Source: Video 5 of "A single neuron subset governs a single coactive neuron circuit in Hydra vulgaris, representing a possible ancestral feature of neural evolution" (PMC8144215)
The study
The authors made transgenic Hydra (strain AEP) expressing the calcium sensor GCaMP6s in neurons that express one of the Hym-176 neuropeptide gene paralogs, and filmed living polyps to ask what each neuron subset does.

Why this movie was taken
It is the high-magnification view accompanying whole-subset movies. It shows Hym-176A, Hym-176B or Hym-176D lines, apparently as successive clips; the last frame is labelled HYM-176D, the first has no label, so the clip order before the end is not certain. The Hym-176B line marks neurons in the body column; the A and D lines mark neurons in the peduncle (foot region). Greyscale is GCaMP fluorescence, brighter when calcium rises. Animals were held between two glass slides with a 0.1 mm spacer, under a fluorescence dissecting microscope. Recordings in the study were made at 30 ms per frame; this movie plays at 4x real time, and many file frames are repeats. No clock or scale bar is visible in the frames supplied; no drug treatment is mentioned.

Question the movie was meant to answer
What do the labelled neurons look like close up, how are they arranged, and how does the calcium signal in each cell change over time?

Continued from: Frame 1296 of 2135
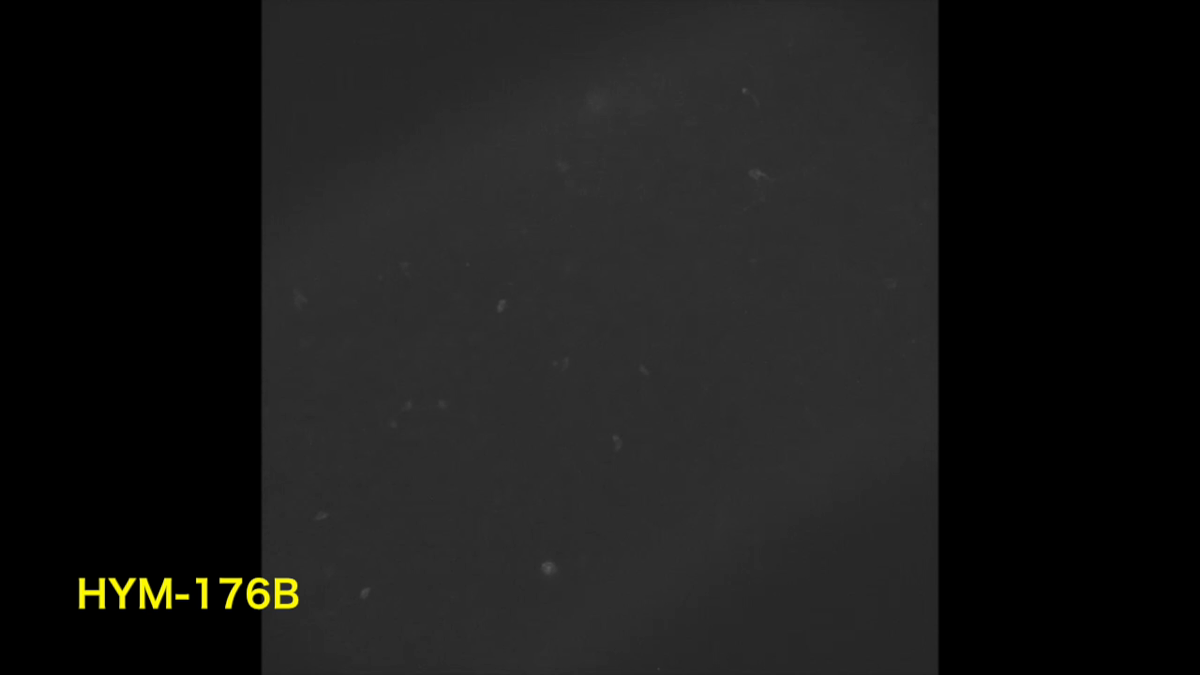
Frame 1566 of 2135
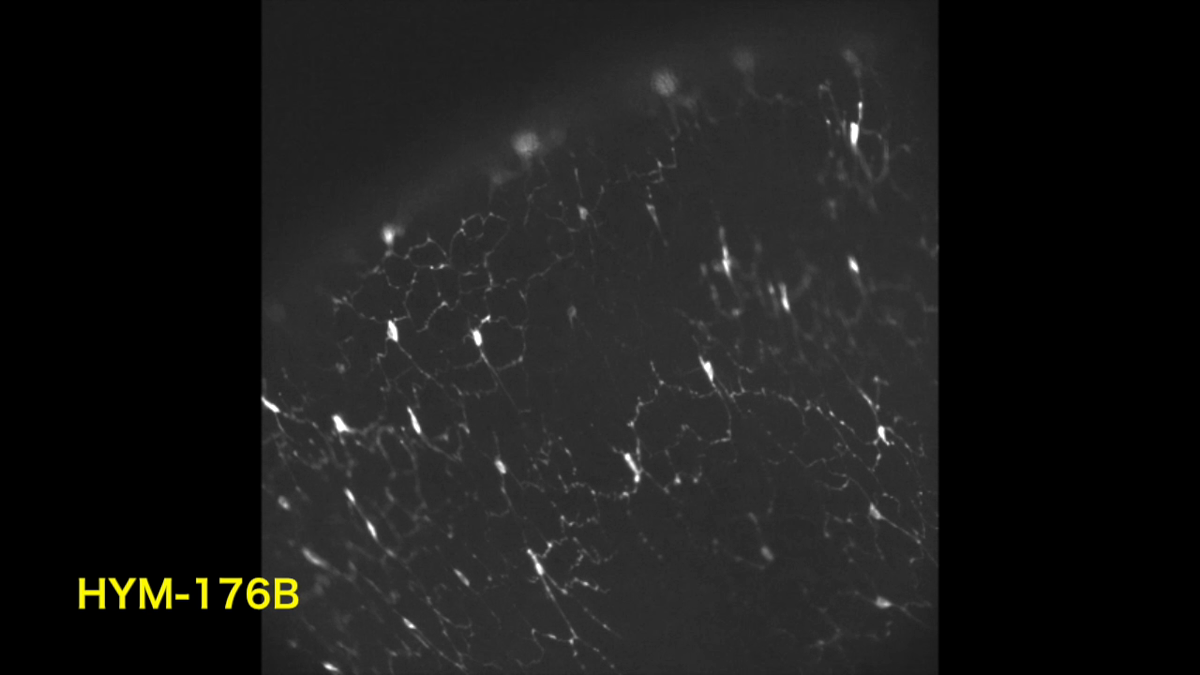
The Hym-176B net climbs from rest to strong collective activity through a train of shared pulses while the body column shortens and widens greatly. The faint scattered somata of the last note light up together, neurites and all, between two closely spaced frames, so those cells were quiet rather than short of sensor. Calcium then falls almost to rest before the next pulse about 50 file frames later. Following pulses come closer, at gaps of roughly 20 to 30, and each starts before the last has decayed, so the signal climbs in steps and stays high. In other work, column neurons fire in synchrony during contraction bursts (PMC7452734).

Shortening begins with the first pulse and continues through the train. Neighbouring neurons followed step by step draw together along the column to roughly half their starting spacing and spread by about half across it, and the far margin leaves view. The direction of shortening stays close to that of the visible margin, so longitudinal ectodermal muscle is the likely source, although curling of the wall may exaggerate it.

At the first pulse most neurites run along the column. As the wall shortens, the fine beaded neurites become loops and near-polygons, probably slackened and skirting epitheliomuscular cells, and many somata come to lie across the axis.

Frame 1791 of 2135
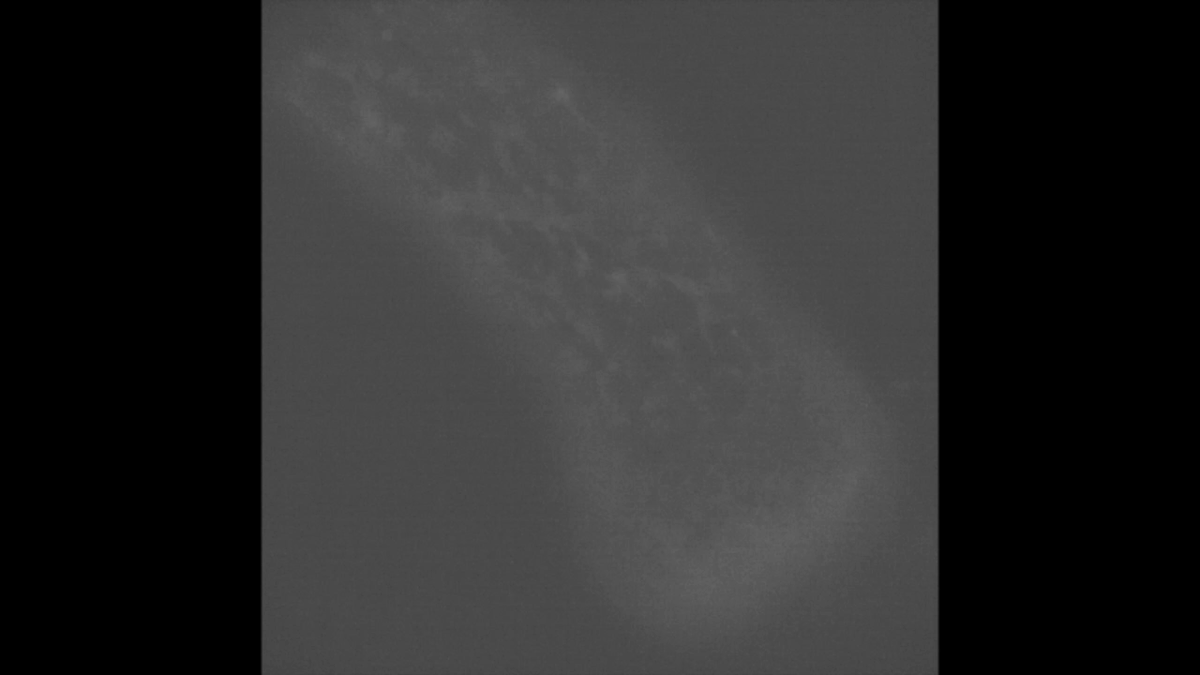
The Hym-176B net keeps firing shared pulses, but at a lower average level, while the column goes on shortening. Neurons dim and rebrighten together at gaps of roughly 25 to 45 file frames until the recording ends, so the burst winds down rather than stopping. At first the tissue hardly moves. Then, with one pulse, the wall contracts quickly: neurons draw together by about a sixth along the margin in a short time, and by about a third over the whole interval, with spacing across the column nearly kept. Much of the drop in signal comes during this fast movement, as neurons leave focus, but cells that sharpen again still peak lower than before, so calcium is lower too.

This suits longitudinal muscle shortened by one strong contraction and then held, or driven partly by another circuit, though a wall curling out of focus would also foreshorten it and explain the lack of widening. Shortening therefore does not simply follow calcium height.

The movie then cuts to another preparation, unlabelled but probably the Hym-176D line, so the lost mesh is not a response. A blunt tissue end, probably the foot, shows faint mottling and a few specks that thin out toward its tip, perhaps the basal disc. The neurons are probably at rest, but weak sensor expression or poor focus could look the same, and the haze may be tissue autofluorescence.

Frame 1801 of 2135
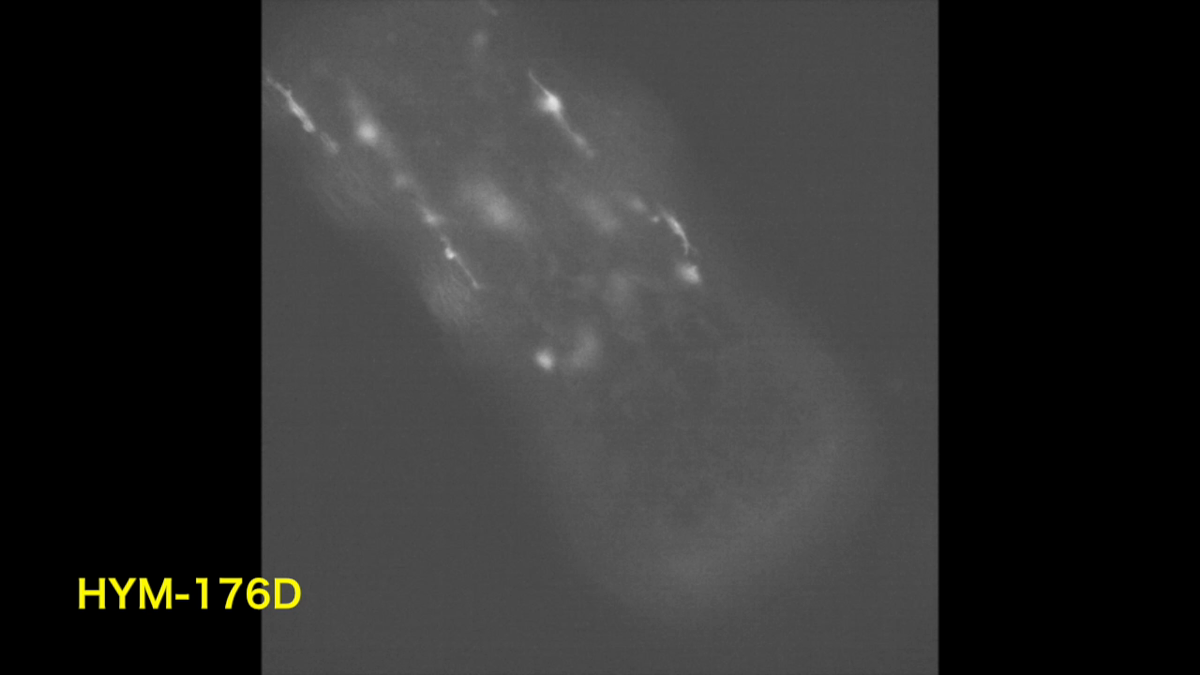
The Hym-176D neurons fire together while the peduncle shortens. The label confirms the line, and at least one faint speck of the last note can be matched to a bright spindle-shaped neuron that barely moved as it first lit up, so that cell was quiet rather than short of sensor. Sharp and blurred neurons brighten together, which refocusing alone would not produce, with no leader at this sampling.

As calcium climbs, neurons draw closer by roughly a tenth along the peduncle and spread slightly across it. The margin bulges and shows fine folds, as expected if longitudinal ectodermal muscle shortens and buckles the wall. The two rise together, so these neurons could drive the contraction, but a shared input could recruit both.

These cells look sparser than in the Hym-176A clip, with mostly lengthwise neurites, some beaded in chains. None lights up in the blunt end, supporting an unlabelled basal disc. Blurred cells probably lie on the far wall.

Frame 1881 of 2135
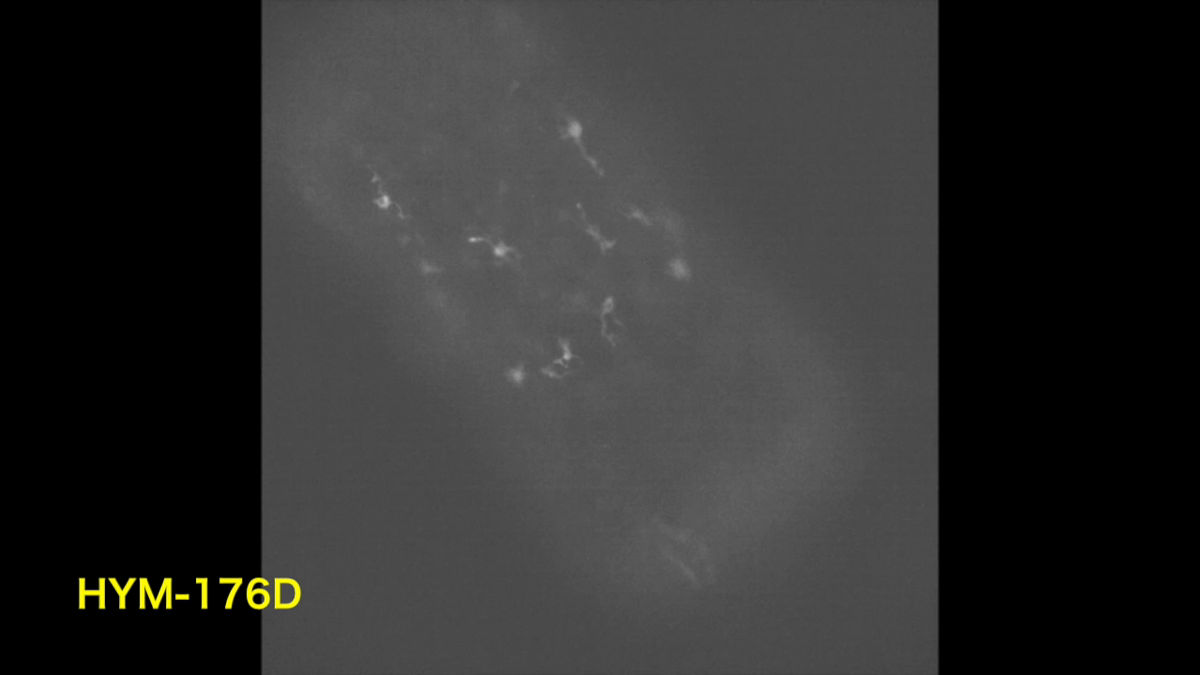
The Hym-176D neurons come off their burst while the peduncle stays contracted. Shortening comes first: cells near the foot close up by about a fifth along the axis, mostly early while still bright, and spread by roughly a tenth across it. That fits longitudinal ectodermal muscle shortening a tube of nearly constant volume. Spacing then barely changes as calcium falls.

The decline is shared: neurons that stay sharp late on still dim together, so focus alone cannot explain it. Muscle tension therefore probably outlasts neuronal firing, although another circuit or the glass slides could hold the shape.

Midway, formerly blurred cells sharpen as a margin neuron blurs. They lie at another depth, as I guessed, though thickening tissue or refocusing could bring them in. Their neurites are short and kinked, running in several directions, so "mostly lengthwise" described only the first focal plane; compression of the wall probably slackened them. Faint folds emerge at the blunt end, perhaps around the aboral pore, without any labelled soma visible there.

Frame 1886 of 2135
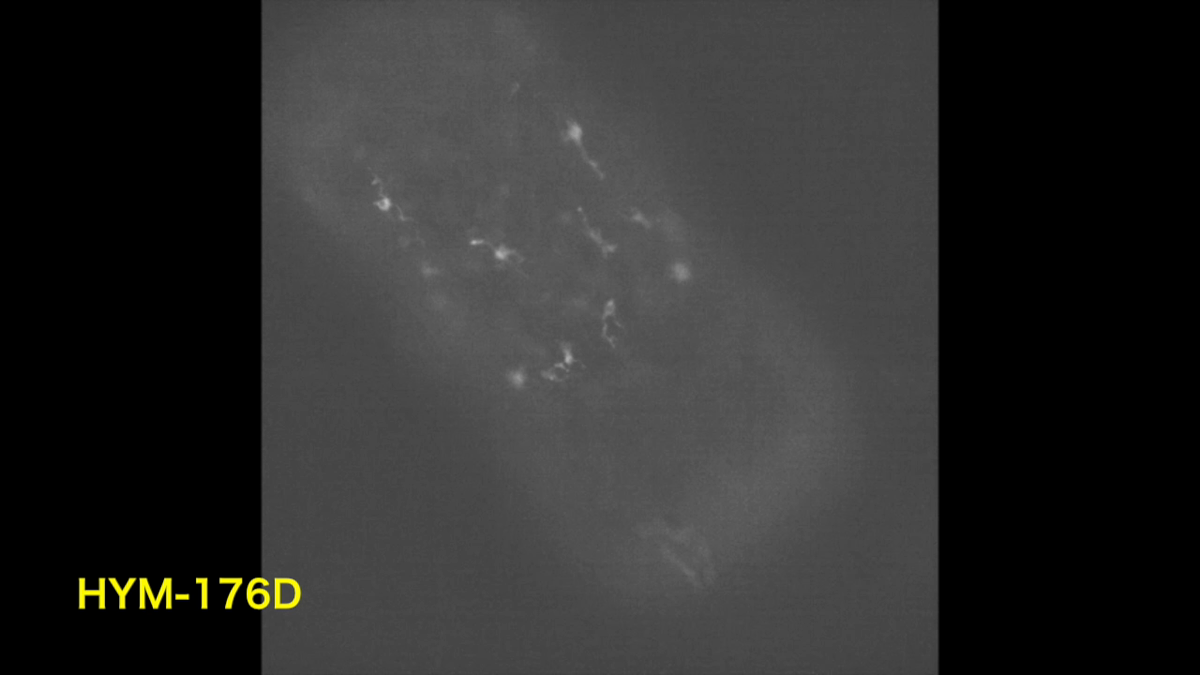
The Hym-176D neurons are still settling after their burst, and the peduncle stays contracted; little else changes in this short interval. Several somata and neurites look marginally dimmer, but the difference is close to the flicker between frames, so it suggests at most a slow tail of calcium clearance and slow sensor decay. No cell shows a new rise.

The neurons all shift slightly toward the foot together and keep their spacing, so this patch of wall is carried along rather than shortened further. Their kinked neurites also keep their shape, as expected if no muscle process nearby has yet relaxed. Held tension with low neuronal calcium supports the earlier view that contraction outlasts the burst, although friction between the slides could also hold the wall.

The folds at the blunt end become a little clearer, probably through a small change in depth, and still contain no recognisable labelled neuron.

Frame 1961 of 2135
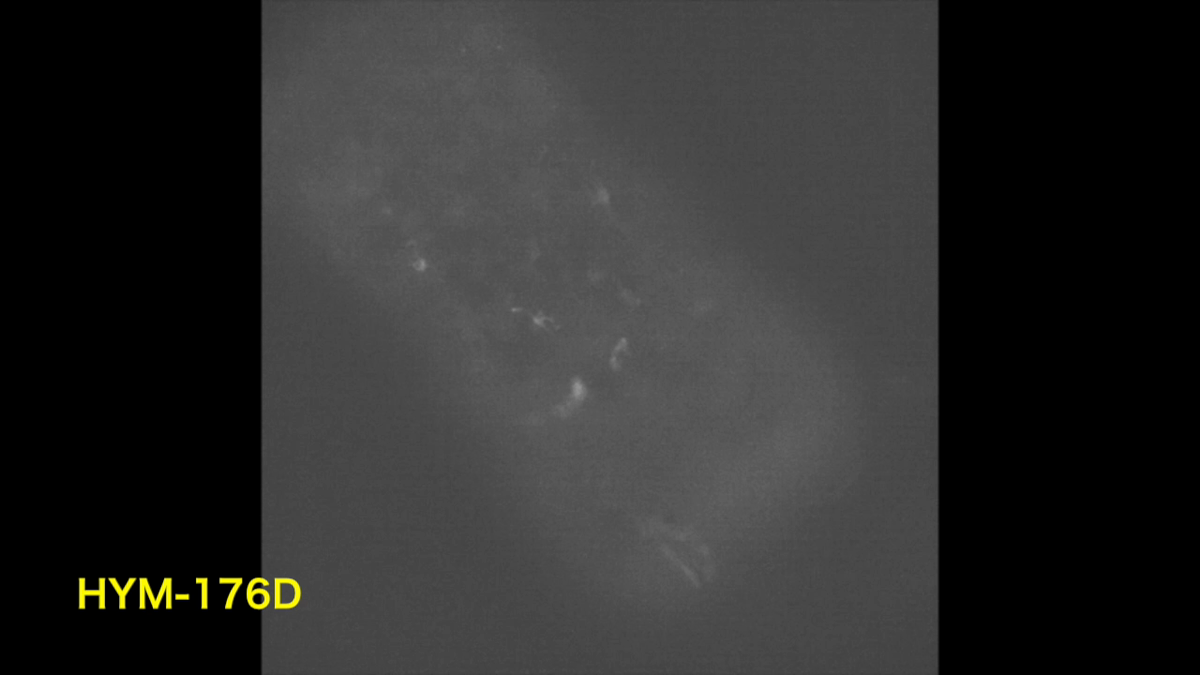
The Hym-176D neurons lose most of their remaining calcium signal while the peduncle shortens again, so my earlier picture of a simply held contraction no longer fits. For the first part of the interval spacing hardly changes. Later the labelled cells move toward a nearly stationary blunt end, and those farther up the body travel farthest, so the group closes up by roughly 15% along the axis. The cells do not spread across it, unlike during the burst, so the wall tilting, curling or folding inward probably contributes alongside longitudinal muscle shortening.

Cells still recognisable in fair focus dim together, which supports calcium clearance after shared firing, although blur exaggerates the loss near the margins. One neuron near the foot keeps a bright, compact core as its neurites blur; it may be turning edge-on or retaining more calcium.

Movement without any new shared rise suggests lingering peptide action, another motor circuit or passive sliding, rather than a fresh Hym-176D burst.

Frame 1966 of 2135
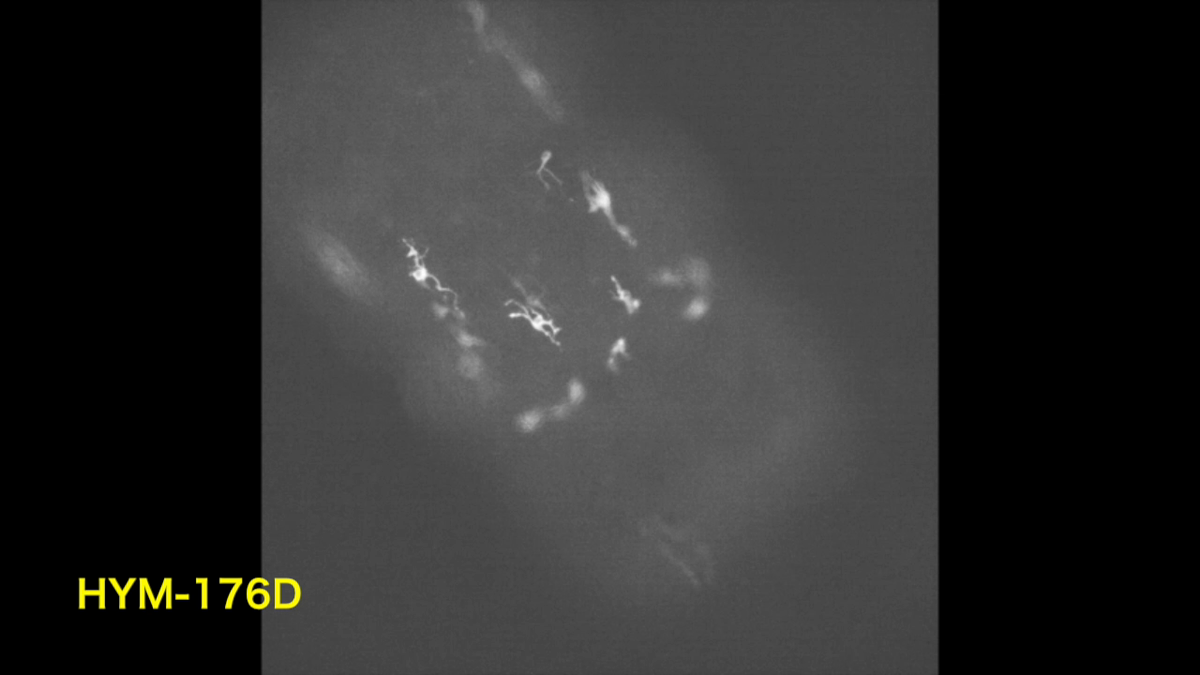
The Hym-176D neurons fire together again, ending the quiet spell, and at the start their calcium rises before the wall visibly shortens. Cells that were barely detectable light up between two closely spaced frames while almost staying in place, with no leader at this sampling. Neurons at several depths brighten at once, the blurred ones without sharpening, so refocusing cannot explain the rise. The last note's fade was therefore largely real calcium loss. That near-stillness also suggests neuronal calcium is not simply a consequence of contraction; if shortening follows, these cells could drive it, though a shared upstream input could recruit nerve and muscle in turn.

Kinked, branched neurites fill with calcium, probably because spikes spread through each whole cell. Most cells seem to form short chains or isolated units, so direct contacts within this subset may not fully explain the synchrony; unlabelled neurons could link them. The folds at the blunt end do not brighten, supporting wall structure rather than Hym-176D neurites.

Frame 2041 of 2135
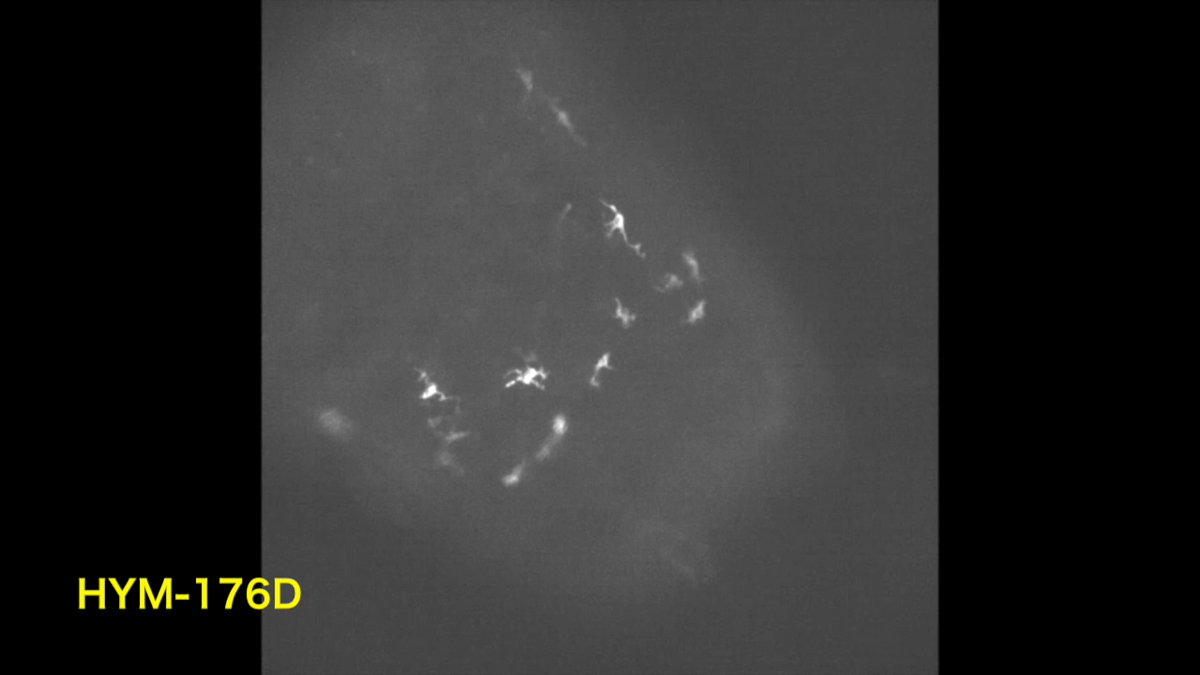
The Hym-176D neurons' burst is followed by strong peduncle shortening, the order expected if these cells help drive it, although a shared upstream input still fits. Movement is fastest early and slows later. Labelled cells on one side close up by about a third toward the nearly fixed foot, those on the other side by only about half as much, while the two sides spread apart by more than a third. Longitudinal ectodermal muscle is probably shortening and bulging the tube, unequally enough to bend it; turning of the wall may exaggerate the difference.

Calcium eases, rises again midway across the subset, then declines. The blurred margin neuron shares this second rise without sharpening, so it is probably another spike or short train that helps sustain contraction, not refocusing. The central neuron's neurites now lie mostly across the axis, as if carried by the deforming wall. Several other neurons sharpen as the bulging tissue probably changes depth.

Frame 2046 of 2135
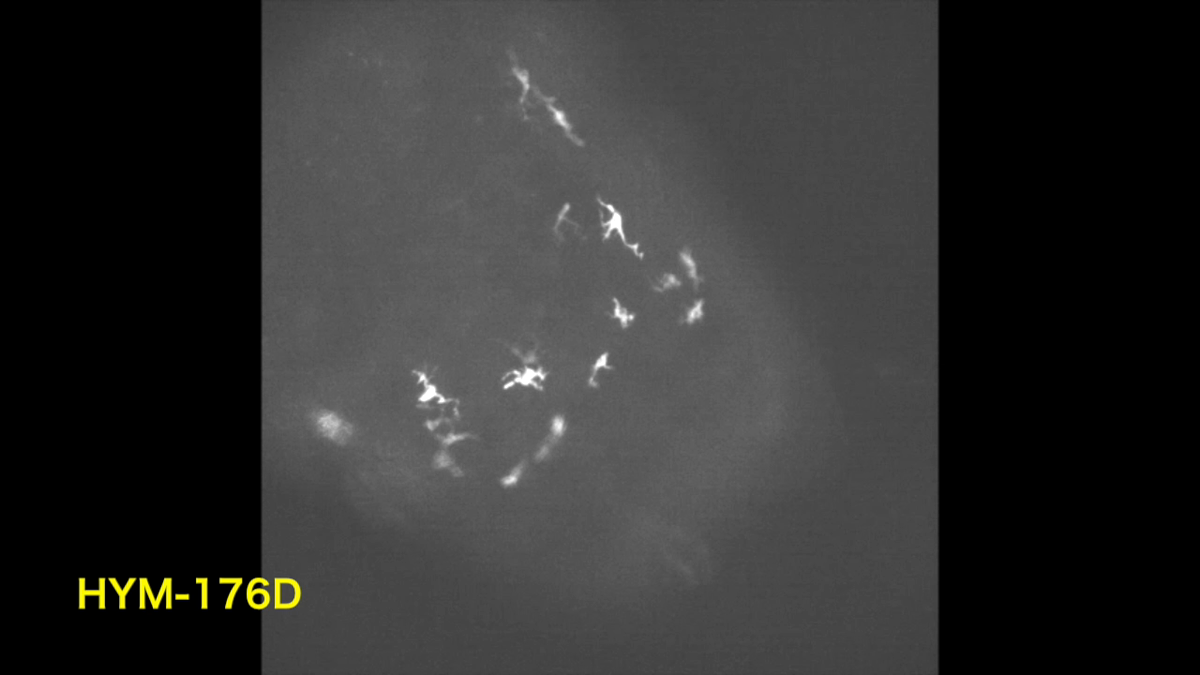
The Hym-176D neurons fire together again while the peduncle is still contracted, adding a new shared calcium pulse to a burst that had been declining. The rise is abrupt and seems to involve most cells at once, with no visible leader. The chain farthest up the body and the faint neuron beside the tall branched one gain side neurites, and fine links reappear between the cells near the lower margin. The blurred margin neuron brightens without sharpening, so refocusing alone cannot explain the change. The brightest somata gain less, probably because they are near saturation.

The cells shift only slightly and largely keep their spacing, so this pulse has not yet produced clear new shortening. Repeated pulses probably renew muscle tension as earlier excitation fades, although a wall already compressed may have little room left to shorten. A faint branched process beside the central neuron also emerges, perhaps from a second labelled cell lying deeper.

